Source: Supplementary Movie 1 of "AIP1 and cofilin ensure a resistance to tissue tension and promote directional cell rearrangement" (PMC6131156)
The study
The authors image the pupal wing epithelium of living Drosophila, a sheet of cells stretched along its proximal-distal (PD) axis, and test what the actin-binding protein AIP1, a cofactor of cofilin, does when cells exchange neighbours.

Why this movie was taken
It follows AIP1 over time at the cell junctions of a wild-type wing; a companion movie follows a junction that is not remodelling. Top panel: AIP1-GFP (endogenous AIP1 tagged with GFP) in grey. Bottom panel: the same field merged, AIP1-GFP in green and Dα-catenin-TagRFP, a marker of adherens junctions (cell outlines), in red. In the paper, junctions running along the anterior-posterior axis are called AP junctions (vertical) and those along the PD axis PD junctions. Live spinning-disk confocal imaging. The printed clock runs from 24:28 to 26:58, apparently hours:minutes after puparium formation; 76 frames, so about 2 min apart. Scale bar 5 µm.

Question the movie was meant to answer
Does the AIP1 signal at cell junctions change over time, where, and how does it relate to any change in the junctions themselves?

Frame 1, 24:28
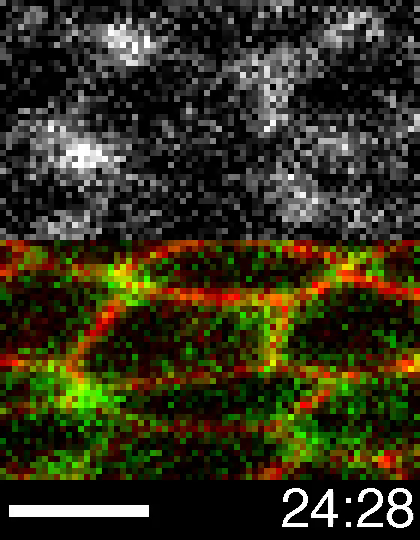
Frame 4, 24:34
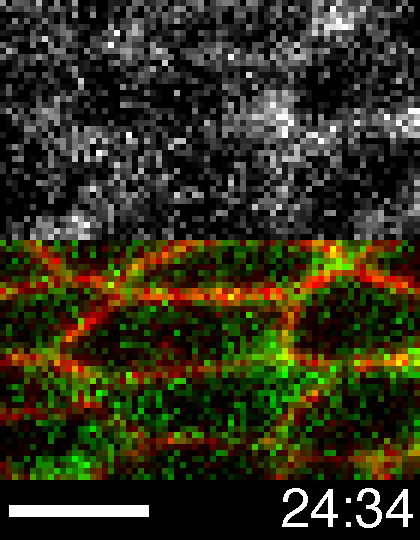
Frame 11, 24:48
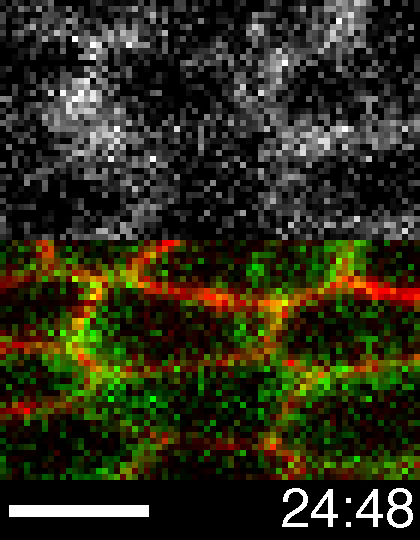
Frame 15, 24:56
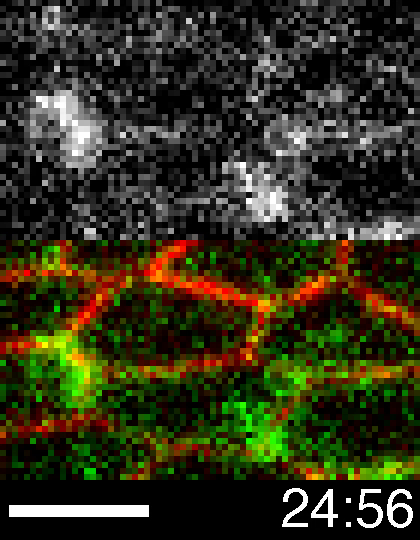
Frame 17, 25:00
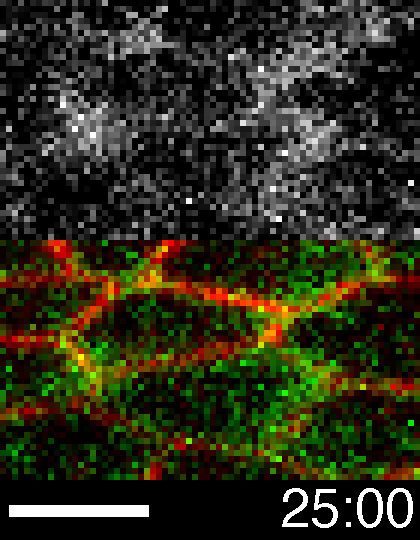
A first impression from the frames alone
A large, lasting contact shortening proceeds on an AIP1-poor, α-catenin-rich contact that rotates away from the PD axis. Seen: this contact starts as a nearly PD line a little over 5 µm long. It is roughly 3.5 µm and oblique by 25:34, and about 2-3 µm and steep by 26:10-26:58. It is among the most α-catenin-rich contacts throughout, and AIP1 appears mainly at its end vertices, rarely along its length. The notes follow the short AP contacts and miss this slow shortening. Inference: there may be two modes of junction loss, a slow one with dense adhesion and little AIP1, and a fast, pulsed, AIP1-rich one near four-way points. AIP1 would then serve the final collapse and hand-over, not shortening in general. Alternative: the two end exchanges passively move the vertices and shorten the contact. Lengths are by eye.

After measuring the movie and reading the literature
A cell edge shortens by sliding corners
In one fly-wing movie, a long contact between two cells more than halves while the lower cell's upper edge shifts sideways past its neighbour, so its length passes to adjoining contacts; this fits ordinary neighbour exchange and gives no sign of a separate AIP1-poor way of losing contacts.

What cannot be settled comes first: this is one contact in one wild-type movie, with no myosin channel, no membrane label and no perturbation. Force, AIP1's function and membrane turnover are untested.

The first reader saw the contact between the central cell (C) and the cell above it (T) shorten, tilt, stay rich in α-catenin and carry little AIP1, and proposed a separate slow mode of junction loss.

The picture is right. Segmenting all 76 frames, T-C falls from 5.75±0.24 to 2.54±0.36 µm and turns from 3 to 36°. AIP1 along it is about 21 grey levels over cell interiors against 70 on the collapsing AP contact; length-matched, 27 against 47. Its AIP1 rises to 33 at the end, and part of its α-catenin rank is a top-to-bottom gradient.

The mechanism reads differently. T-C holds still for eight frames, drops about 1.8 µm as C gains its upper-left neighbour, creeps at about -0.9 µm/h, then loses more as the right-hand exchange completes. Meanwhile T's lower border stays 8.23 µm and C's upper border 5.86 to 6.14 µm. In 5 of 5 reference frames T-C's right vertex and C's upper-left corner both travel about 3 µm proximally while T-C's left vertex nets under 0.7 µm. C's upper edge shifts past T, and length is handed to adjoining contacts. α-Catenin density stays flat as its total falls, as expected if the contact is re-partitioned, not squeezed.

Two comparisons weigh against a special molecular mode. In Movie 2 the equivalent contact has the same low AIP1 and strong α-catenin but neither shortens nor rotates (1 of 1). The α-catenin-dim lower contact C-B also halves. AIP1 on the shrinking AP contact rises over its whole approach, as in Fig. 1f.

Several measurements limit my reading. Only 2 of 3 borders are constant within 5%, and Movie 2's are not. Four of four flanks rotate but two of four shorten. Increments correlate only -0.41. The moving vertex is not the brightest in AIP1 (65; C-B left 79), though its AIP1 follows its own speed (rho=0.71).

The source paper shows this field (Fig. 1e) and draws the geometry (Supplementary Fig. 1c) without measuring flanks in the figures I opened. Length-conserving vertex sliding is published for the germband. What remains is one wing example. Measuring many exchanges, with and without AIP1, would test it.

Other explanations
(a) Two modes of loss, slow/adhesion-dense/AIP1-poor and fast/AIP1-rich: about 8%. For: AIP1 is low on T-C, and between the two steps loss is indeed slow (-0.9 µm/h). Against: same state, no shortening, in the 1 Movie 2 contact; the α-catenin-dim C-B halves too; most loss falls in steps at the two exchanges; C-R's AIP1 rises throughout its approach (Fig. 1f).
(b) Active myosin contraction of T-C: about 15%. For: paper Fig. 5 (opened) shows a weak PD bias of myosin. Against: T's border does not shorten and α-catenin does not concentrate. Untestable here.
(c) The finding's own alternative (end exchanges move the vertices): in essence the best explanation. The word 'passively' is untested.
(d) Artefact: length cannot come from drift; the α-catenin rank is partly focus/tilt.

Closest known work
PMC6037471 (opened, passages; Vanderleest 2018, germband), nearest: vertices slide along cell peripheries, and a contracting interface plus its adjacent interface keep a constant total length. Same: length passes between neighbours as a vertex slides. Differs: germband, vertical contact contracts; here one pupal-wing PD flank loses length, with AIP1 and α-catenin measured. It attributes a similar conservation in the notum to Curran 2017, PMC5703647 (opened, passages; that statement not found in them).
PMC6131156 (source, opened): AIP1 on remodelling AP junctions; geometry as drawn.
PMC11496784 (opened, passages): AIP1 and Coronin-1 at reconnecting wing junctions; flanks not measured in the passages read.
PMC8887740 and PMC6291457: search results only. Sugimura and Ishihara 2013: not found by search, not opened.
Left as new: one measured wing example, with AIP1 and α-catenin on the contact that gives up length.

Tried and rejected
Drift or vertex misidentity: vertex-to-vertex length, five reference frames agree. AIP1 inverse to α-catenin across contacts: rho=0.02 main, -0.35 (p=0.28) Movie 2. Compaction of α-catenin: flat density. Blur as sole cause of high C-R AIP1: length-matched difference remains. Withdrawn from my first version: 'not slow, fastest in the first 30 min' (it is a step in frames 9-15 at the left exchange, slow between steps); 'only C's distal tip retracts' (C's upper-left corner shifts too); a border sum rule for all cells (2 of 3); all flanks shortening (2 of 4); a moving end brighter than all others (not so).

